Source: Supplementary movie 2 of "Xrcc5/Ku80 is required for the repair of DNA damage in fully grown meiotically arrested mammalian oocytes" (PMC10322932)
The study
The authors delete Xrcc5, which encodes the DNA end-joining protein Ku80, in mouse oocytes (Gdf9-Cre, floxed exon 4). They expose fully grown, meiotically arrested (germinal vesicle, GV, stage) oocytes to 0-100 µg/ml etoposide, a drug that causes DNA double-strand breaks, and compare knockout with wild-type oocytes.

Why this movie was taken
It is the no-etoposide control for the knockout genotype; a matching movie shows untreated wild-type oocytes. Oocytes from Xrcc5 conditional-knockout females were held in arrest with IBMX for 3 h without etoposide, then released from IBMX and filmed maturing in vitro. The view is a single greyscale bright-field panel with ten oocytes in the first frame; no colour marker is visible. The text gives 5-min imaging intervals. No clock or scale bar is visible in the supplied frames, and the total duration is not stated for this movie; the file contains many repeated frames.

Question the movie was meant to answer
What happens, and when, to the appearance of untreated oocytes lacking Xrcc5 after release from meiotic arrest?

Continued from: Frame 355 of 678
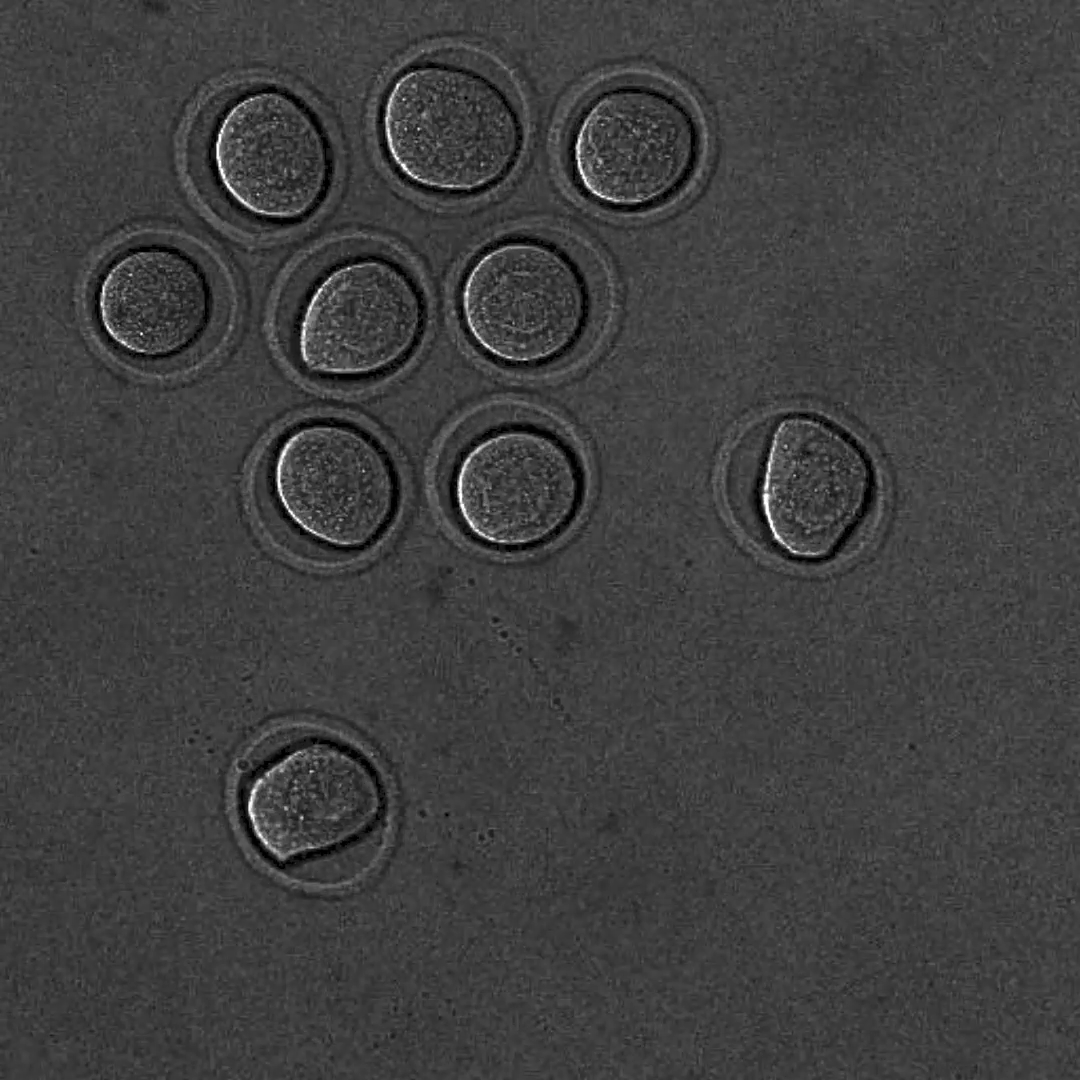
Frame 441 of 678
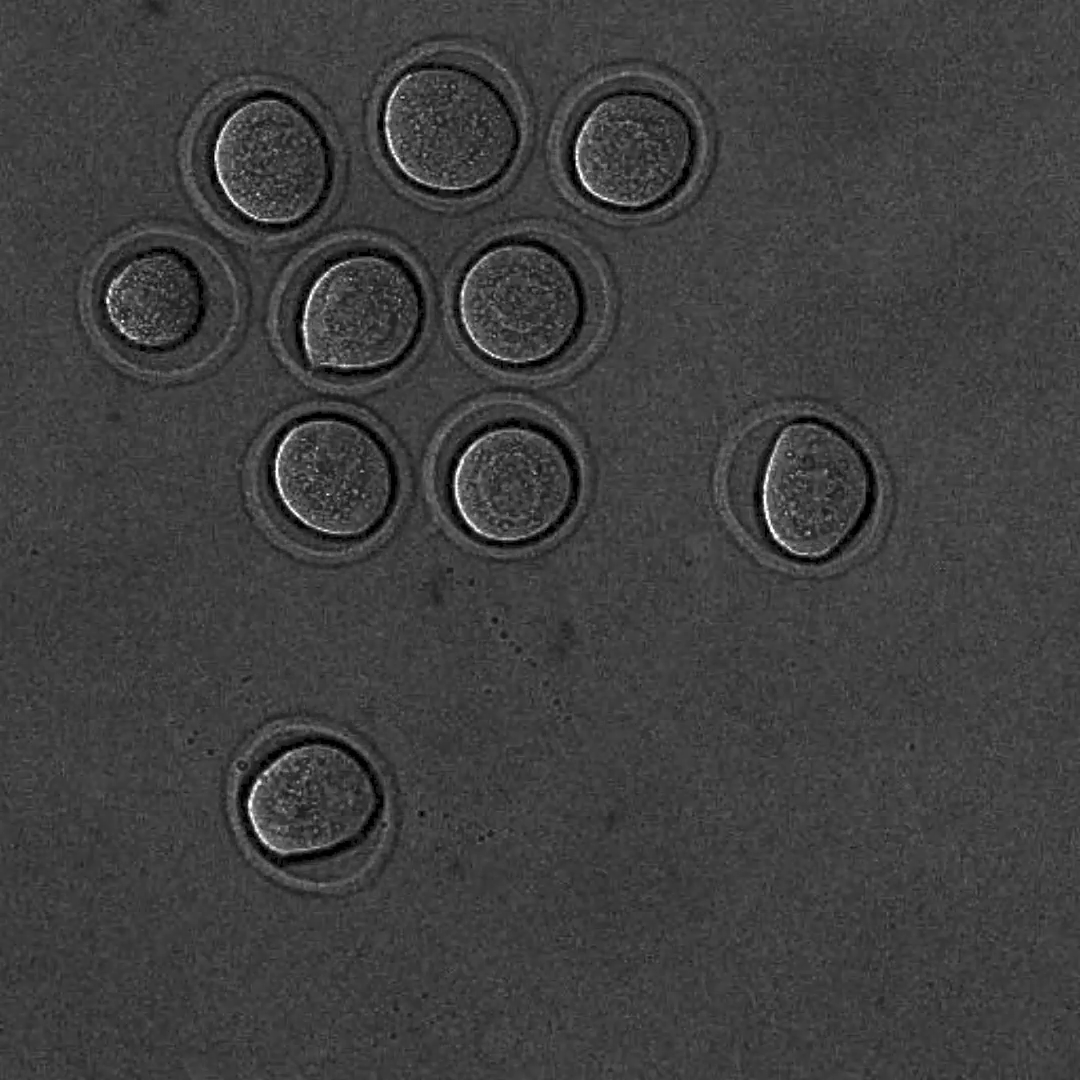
The round oocyte at the group's outer edge is probably degenerating or losing control of its volume. It loses roughly another tenth of its diameter inside an unchanged zona, and early in the interval its outline becomes uneven and its cytoplasm coarser and darker; the shrinkage then stops. At its smallest it is about a quarter narrower than before the shrinkage began, which for a sphere means that more than half of its volume is gone. Such a loss is too large for a focus change, so water and probably solutes have left the cell. None of the twelve untreated wild-type oocytes in the companion movie shrinks like this, but one cell in ten cannot be attributed to missing Ku80, because occasional oocytes also die in culture.

The other nine remain intact, probably in prometaphase or metaphase I. A granular ring persists near the centre of several, sharpest in the two round oocytes beside the elongated one and below it, and it encloses a smaller zone than before in the first of these, so organelles are probably closing in on a central spindle. No polar body is visible.

The solitary oocyte and the isolated one gradually lose their corners, as does a lower oocyte in the group, while the elongated cell broadens but keeps its sharp tip. Remaining zona contacts are probably releasing unevenly, letting weak cortical tension round the cells.

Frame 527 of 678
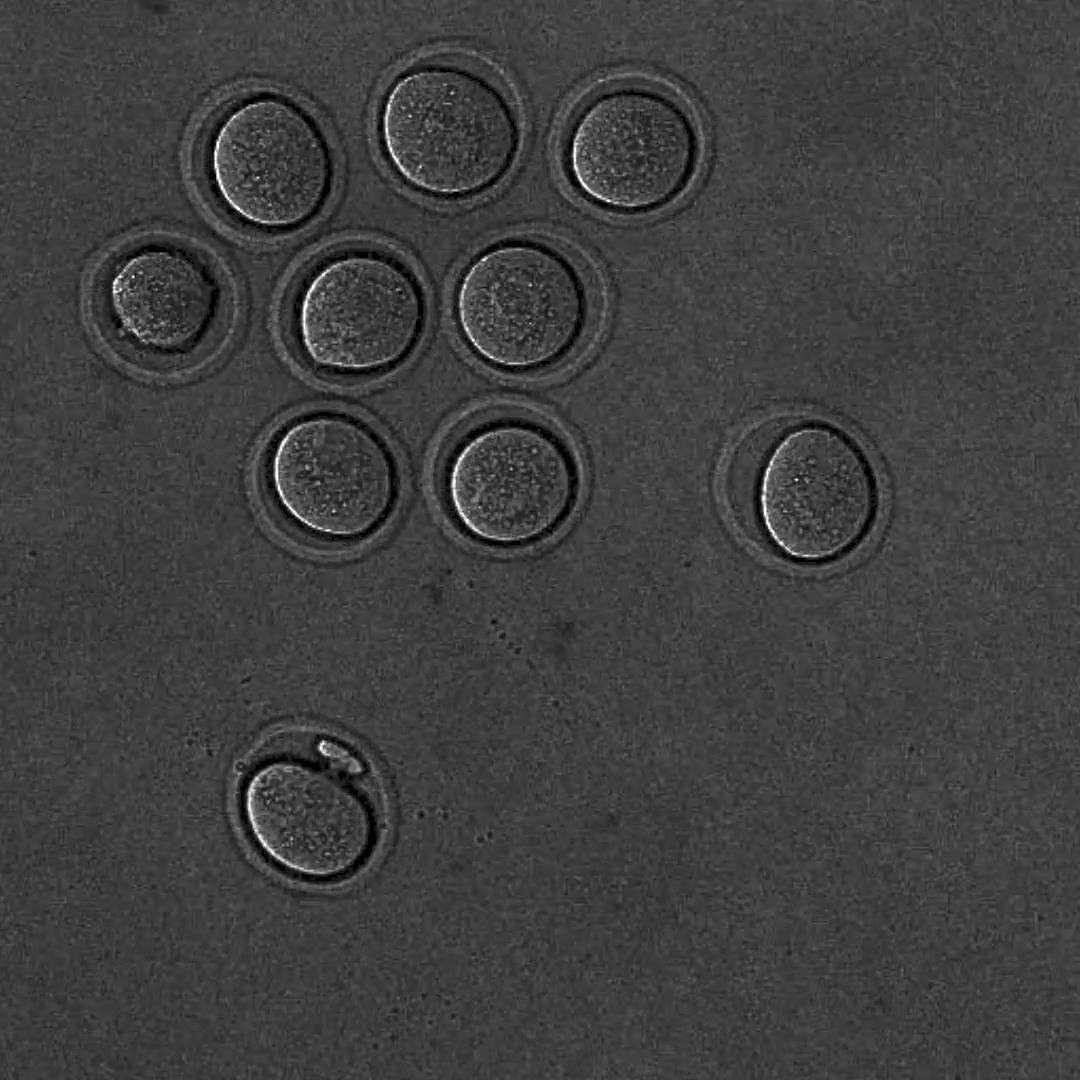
The solitary Ku80-deficient oocyte has probably completed meiosis I, about ten hours into the movie. Within about ten minutes it pushes out a bud that becomes a small, elongated body beside its cortex, most likely the first polar body, while the oocyte shifts across the perivitelline space and becomes a smooth oval. In other mouse oocytes, APC/C activation once kinetochores are attached destroys securin and cyclin B1; homologues separate, and an actomyosin ring pinches off the set nearest the cortex. The small size and peripheral site imply that its spindle had reached the cortex, although no migration was resolved. One such division suggests that Ku80 is not strictly required for anaphase I.

The other eight intact oocytes show no polar body, and a ring persists in the round cell beside the elongated one, now tighter and enclosing less than half of the cell's diameter, so they probably remain in meiosis I. The elongated oocyte loses its sharp tip and the isolated one smooths into an oval, further evidence that zona contacts are releasing.

The shrunken oocyte begins to regain a little diameter and, midway through, develops a ragged, blebbed edge with a fine thread. Its membrane is probably lifting off the cortex in places as the cell takes up water, which could be either the course of dying or part of a recovery.

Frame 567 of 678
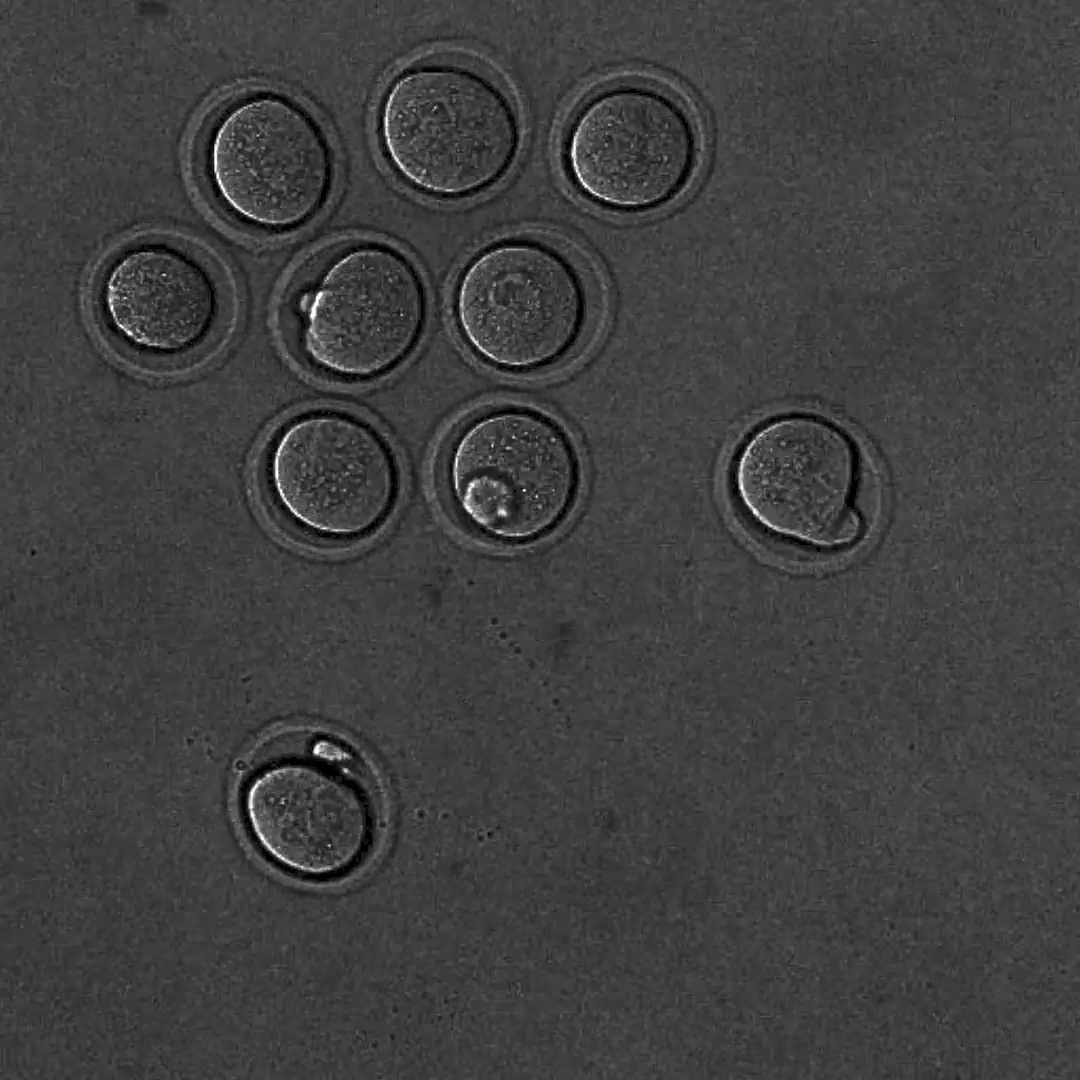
Anaphase I and polar body extrusion are spreading asynchronously through the Ku80-deficient oocytes. In the lower oocyte beneath the ringed cell, a bright crescent appears at the cortex, becomes a small body within about ten minutes, then rounds up and persists. This is most likely a first polar body lying over the oocyte along the viewing axis.

Late in the interval, the isolated oocyte swings across its perivitelline space and pushes out a rounded bulge, while the formerly elongated oocyte forms a small bud beside an indented cortex. Both are probably beginning extrusion, with actomyosin constricting the cortex above an off-centre spindle, though separation is not established. Counting the solitary oocyte, four of nine intact cells have probably extruded or started, so losing Ku80 alone evidently permits anaphase I.

The ringed neighbour's zone sharpens and lies slightly off-centre, perhaps reflecting early spindle migration. The shrunken oocyte's blebs disappear and its edge is smooth again, so the blebbing was transient and did not end in lysis.

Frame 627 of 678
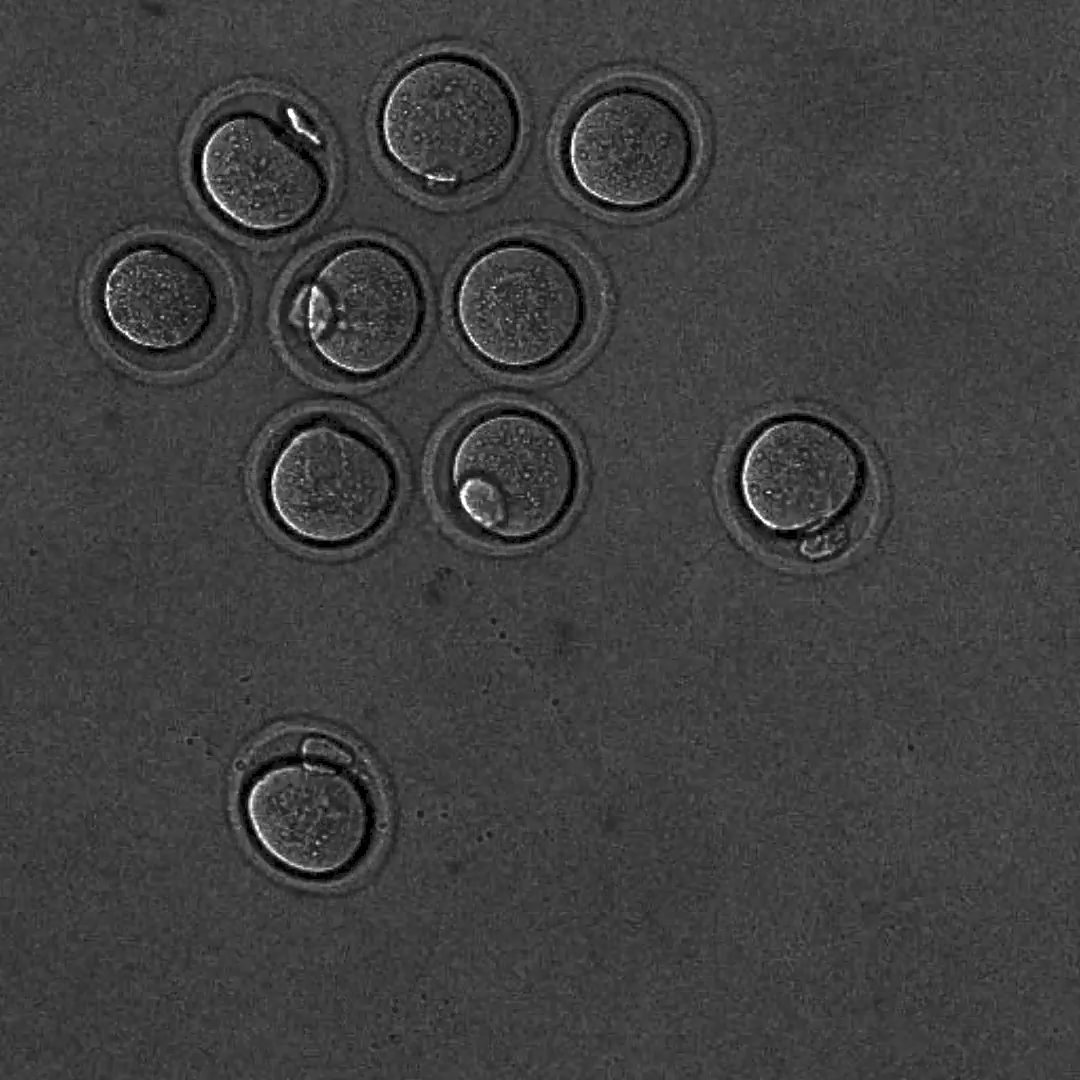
Polar body extrusion has now spread to most of the intact Ku80-deficient oocytes. The isolated oocyte's bulge becomes a separate small body early in the interval and the oocyte rounds up, so this division probably completed. The formerly elongated oocyte briefly becomes lobed, with small blebs, then recovers a smooth outline with a persistent body at its cortex. That looks like transient cortical instability during polar cytokinesis rather than death.

Later, the upper oocyte beside the degenerating cell pushes out a small bud that becomes a bright, elongated body beside its indented cortex. In the large upper oocyte a thin cortical sliver appears only at the end, probably an early polar body. The lower oocyte's cortex also peaks and flattens, perhaps before extrusion.

Five of nine intact cells therefore have probable polar bodies, and a sixth may be starting. The ringed oocyte and the late corner oocyte have none; late breakdown may explain the latter. Homologue separation apparently does not require Ku80, though bright-field cannot show segregation accuracy.

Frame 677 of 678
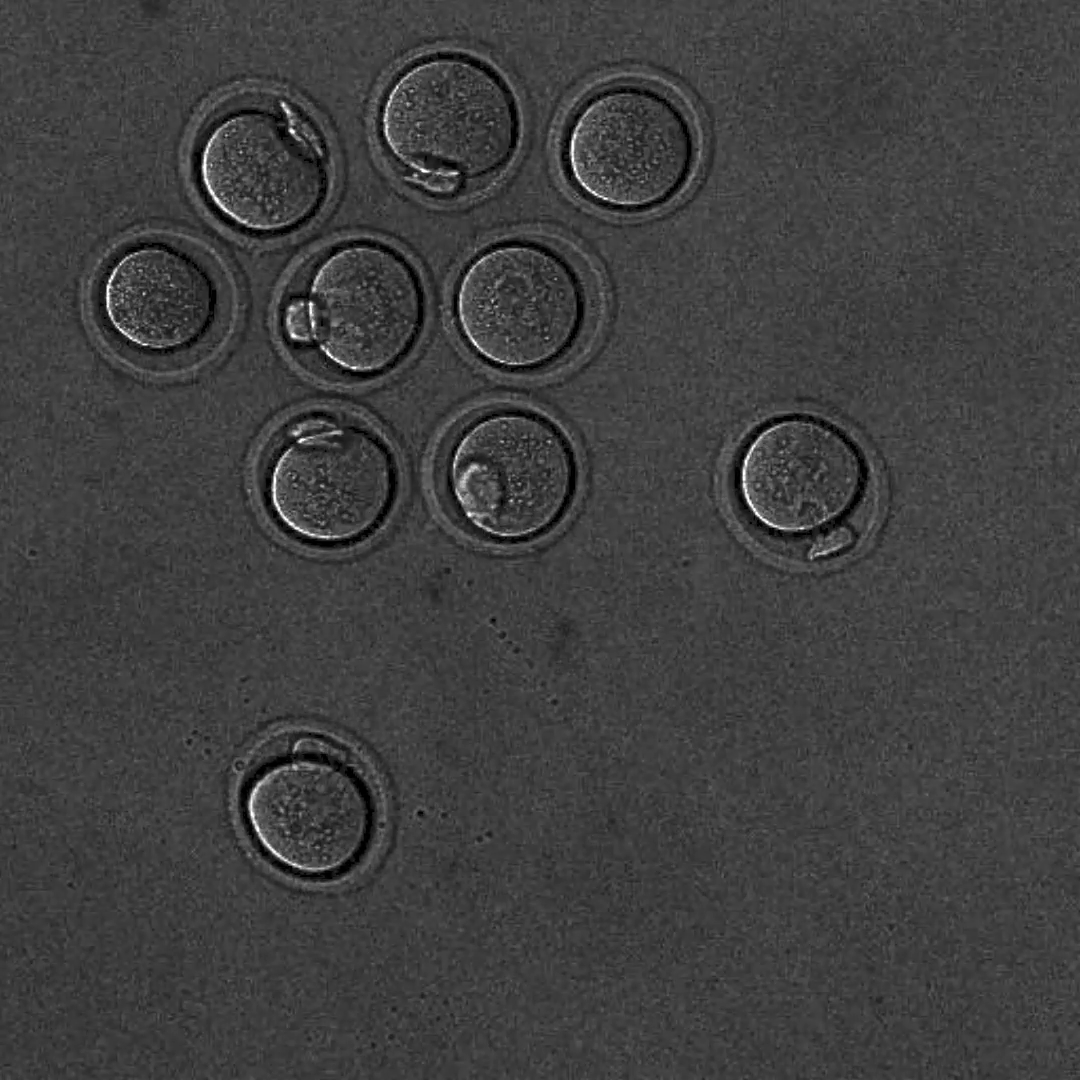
Polar body extrusion has probably now occurred in seven of the nine intact Ku80-deficient oocytes. The lower oocyte passes quickly from a peaked cortex to a blunt, square bud and then a separate flattened body that persists, so the peak did precede extrusion. In other mouse oocytes, the spindle and chromosomes drive local cortical bulging before an actomyosin ring pinches the bud off. The large upper oocyte's sliver grows outward into a persistent small body, supporting the earlier tentative reading. In the formerly elongated oocyte, the irregular fragments consolidate into one compact body while the egg stays smooth, as expected if its cortical instability was transient.

The extruded cells have probably moved on toward metaphase II, which bright-field cannot confirm. The ringed oocyte's zone stays small and somewhat off-centre but does not reach the cortex, so if its spindle has begun to migrate, it has not arrived. The late corner oocyte remains undivided. The shrunken cell stays small and smooth-edged.

Most oocytes therefore complete visible meiosis I without Ku80 in the absence of etoposide. Nine of twelve untreated wild-type oocytes in the companion movie have polar bodies by its last frame, so this pair of movies shows no clear difference in frequency.

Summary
Prophase-arrested oocytes resume meiosis when cAMP falls and CDK1 activates: the germinal vesicle (GV) breaks down, a spindle forms, then APC/C activation separates homologues and a polar body pinches off. Only the visible steps were filmed. The file holds 159 different images shown at a steady rate, so at the stated 5-min interval it covers about 13 h; times below rest on that and count from the first frame.

All ten Ku80-deficient oocytes kept nucleoli through frame 27 (35 min). Probable GV breakdown, inferred from nucleolar loss, began by frame 41 and had reached eight cells by frame 53 (50 to 65 min). The ninth followed at about 1.5 h and the last at about 2.9 h. Granular rings, probably organelles around spindles, appeared by frame 269 (about 5 h), spread, and tightened in at least one cell. Several cells became angular after breakdown, then rounded. One outer-edge oocyte shrank from about 4 h to 8 h, then partly re-expanded.

The first polar body formed at frames 517 to 521 (about 10.1 h) and the last two began at frame 627 (about 12.3 h). By 677, seven of nine otherwise intact oocytes had one.

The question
Untreated oocytes lacking Xrcc5 lose their nucleoli one by one, mostly within about an hour, remain without polar bodies through a long prometaphase/metaphase I, then mostly extrude polar bodies 9 to 11 h after their own breakdown; seven of all ten do so. Ku80 is therefore not strictly required for resumption or the first polar division.

The matching wild-type movie runs on the same clock. All twelve of its oocytes lose their nucleoli by about 70 min, the first polar body comes at about 9.4 h, and nine of twelve have one by the end. The same rings and angular shapes appear. The two late breakdowns and the shrinking cell have no wild-type match, but two small samples cannot show an effect of genotype. Elsewhere, the end-joining inhibitor SCR7 did not affect breakdown in etoposide-treated oocytes but lowered polar body extrusion even in undamaged ones (PMC10068936), while untreated Xrcc5 knockout females ovulated at normal rates (PMC10603181). The movie cannot reveal chromosome segregation or DNA breaks.

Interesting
The last two oocytes to lose nucleoli, the ringed neighbour and upper corner cell, are the two otherwise intact cells without polar bodies. A fixed delay would explain the corner cell, which had only about 10.3 h after breakdown, but less easily the ringed cell, which had about 11.7 h, longer than any cell that divided (9.3 to 11.3 h). Its ring stays off-centre without reaching the cortex, so checkpoint arrest or stalled spindle migration is possible. Wild type shows the same link: two of its three undivided oocytes were the last to break down. Confidence: moderate in the association, low in cause. Test with longer filming, labelled chromosomes and spindles, cyclin B1–fluorescent reporters and MPS1 inhibition.

One oocyte lost over half its volume inside an unchanged zona, blebbed for about an hour and a half, then regained roughly a third of the lost volume with a smooth edge and no polar body. Before maturation the zona attachment sets mouse oocyte volume, and active regulation by the glycine transporter GLYT1 starts only after release (PMC5429605). Faulty regulation or swelling of a dying cell could explain this. Confidence: high in the size change, low in meaning. Test with viability dyes, z-stacks, and GLYT1 or ion-transport perturbation.

Several oocytes in both genotypes became angular 20 to 40 min after nuclear loss and rounded before or around extrusion. Uneven zona release, with falling cortical tension, may explain this. Confidence: moderate. Test with cortical-tension measurements, myosin imaging and zona removal.

